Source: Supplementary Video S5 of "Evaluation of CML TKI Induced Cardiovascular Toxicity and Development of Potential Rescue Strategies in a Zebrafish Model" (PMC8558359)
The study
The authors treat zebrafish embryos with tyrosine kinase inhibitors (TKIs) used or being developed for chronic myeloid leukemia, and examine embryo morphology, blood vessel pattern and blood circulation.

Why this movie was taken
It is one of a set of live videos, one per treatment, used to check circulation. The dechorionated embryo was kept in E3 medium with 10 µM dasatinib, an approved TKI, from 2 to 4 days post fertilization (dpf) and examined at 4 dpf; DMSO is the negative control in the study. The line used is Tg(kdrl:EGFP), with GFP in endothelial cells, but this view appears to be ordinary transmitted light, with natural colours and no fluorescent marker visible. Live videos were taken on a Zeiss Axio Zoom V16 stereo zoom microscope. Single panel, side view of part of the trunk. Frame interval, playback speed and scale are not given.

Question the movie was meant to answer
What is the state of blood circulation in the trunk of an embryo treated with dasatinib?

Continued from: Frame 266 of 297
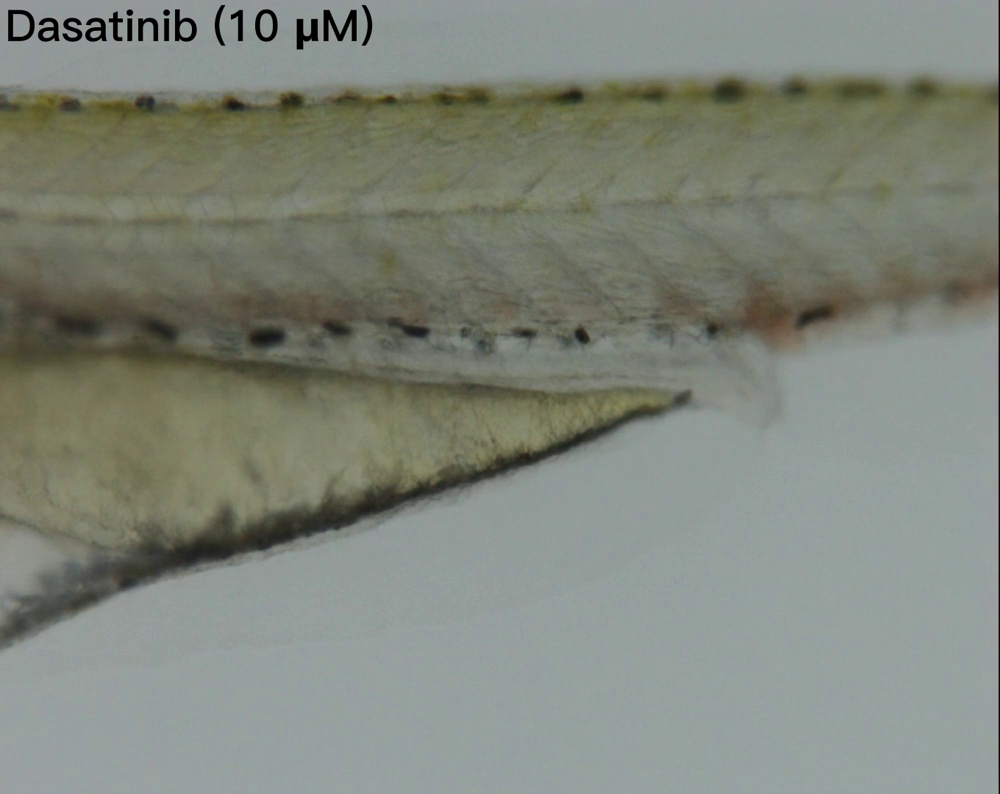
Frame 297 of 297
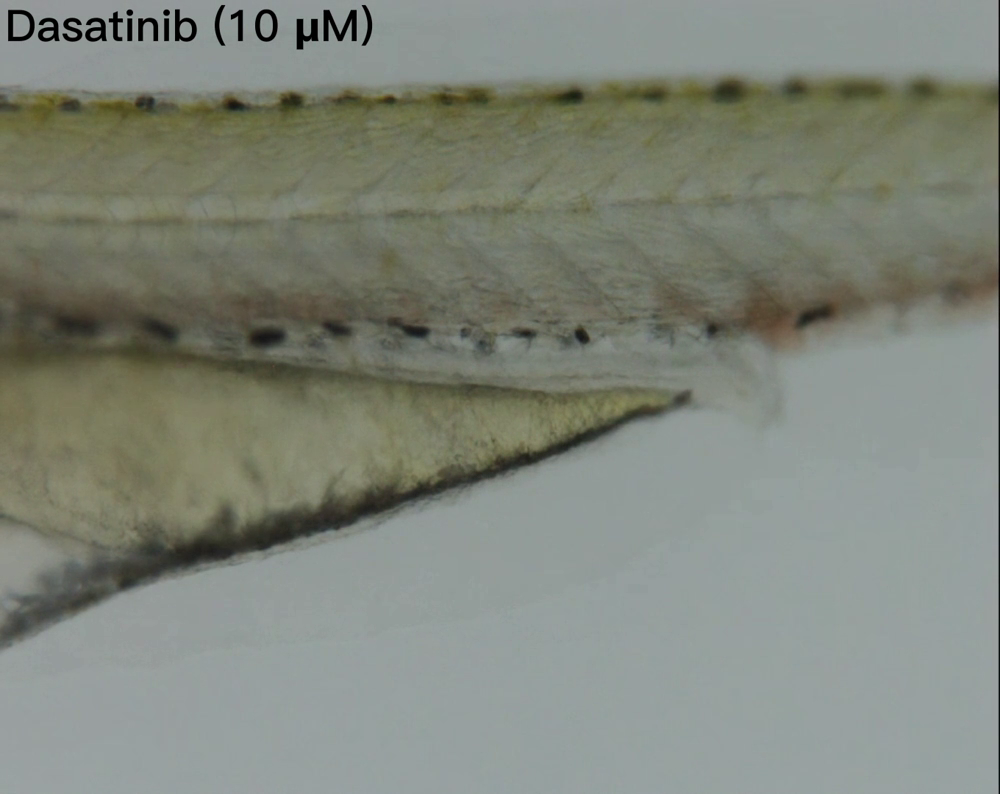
The trunk circulation did not visibly change through the end of the movie. Erythrocytes above the gut and behind the vent keep their distribution, no cell group passes along the vein, and the aorta never shows a blood column. The whole clip therefore gives no visible evidence of circulating blood. The study's DMSO larva shows clear streaming in both axial vessels in a clip of nearly the same number of frames, so circulation here is probably arrested or close to it; at most a trickle of scattered cells could have escaped notice. The gut, by contrast, has carried a slow bulge about two muscle segments tailward over the clip, so the animal is alive.

If flow has failed, the dose makes it hard to blame one kinase. Dasatinib blocks ABL and SRC-family kinases at nanomolar levels in biochemical assays, so 10 µM in the medium could also reach weaker targets, although the amount entering the tissue is unknown. The heart, endothelium or both could be affected. A view of the heartbeat would test the pump, and endothelial GFP would test vessel pattern; both need matched DMSO controls.

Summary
In a 4 dpf zebrafish, the heart pumps blood tailward through the dorsal aorta in pulses, and the caudal and posterior cardinal veins return it headward. Haemoglobin makes erythrocytes visible here without the endothelial GFP. At frame 1, this dasatinib-treated embryo has ordered muscle segments, a notochord, melanophores and red cells, so body patterning and blood formation had occurred. Erythrocytes lie in broken patches at the level of the cardinal vein and in a denser pool behind the vent, continuing tailward along the ventral edge; the aorta shows no blood column. From frame 1 to 297, that distribution persists. No cell group moves along either axial vessel, and the tint inside the vessels varies no more than in empty medium. Trunk muscle is still. The gut is not: a slow bulge travels about two muscle segments tailward along the top of the yolk over the clip, probably a gut contraction wave, with the region behind it easing back after about frame 200. Elapsed time is unknown because the frame interval is not given.

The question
The movie answers the question for visible flow. Red cells are present in the trunk, but they do not circulate detectably: frames 1, 71, 146, 216 and 297 keep the same patches and pool, and the consecutive frames ending at 149 show no stepwise movement. The study's DMSO video, at similar size and compression, shows continuous bands of blood in both axial vessels, streaming tailward in the aorta and headward in the vein, and a bosutinib video also shows brisk flow. A normal stream would therefore have been seen, so circulation here is probably arrested or reduced to a trickle. This agrees with other work in which dasatinib caused oedema, lack of circulation and blood aggregates in zebrafish embryos [PMC8781212]. The movie shows one embryo and not its heart, so the cause (weak pump, obstruction or leakage) remains open.

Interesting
First, the blood sits on the venous side, with an empty-looking aorta and a pool behind the vent (frames 1–297). Flow normally remodels the caudal vein plexus into a uniform vein by 60 hours [PMC8318303], and the DMSO larva has no such pool, so stalled blood, failed remodelling or leakage is likelier than normal crowding. Imaging gata1:DsRed erythrocytes with kdrl:EGFP at high speed, together with the heart, would show whether cells are inside vessels and whether the pump has failed.

Second, gut muscle contracts beside vessels with no visible flow. The movement is clear, but that it is a peristaltic wave is an interpretation. It suggests that gut smooth muscle, at least, keeps working after two days of drug and without visible flow. Recording several minutes in DMSO and drug groups would show whether wave rate and speed are normal.

Third, the yolk extension is several times deeper than in DMSO, and a clear space lies beneath the yolk toward the head. These could reflect delayed yolk use and oedema, perhaps secondary to failed flow, but a bosutinib larva has a deepened yolk with flow intact. Measuring both from 2 to 4 dpf, alongside heart rate and lipid staining, in DMSO and drug groups would test this.

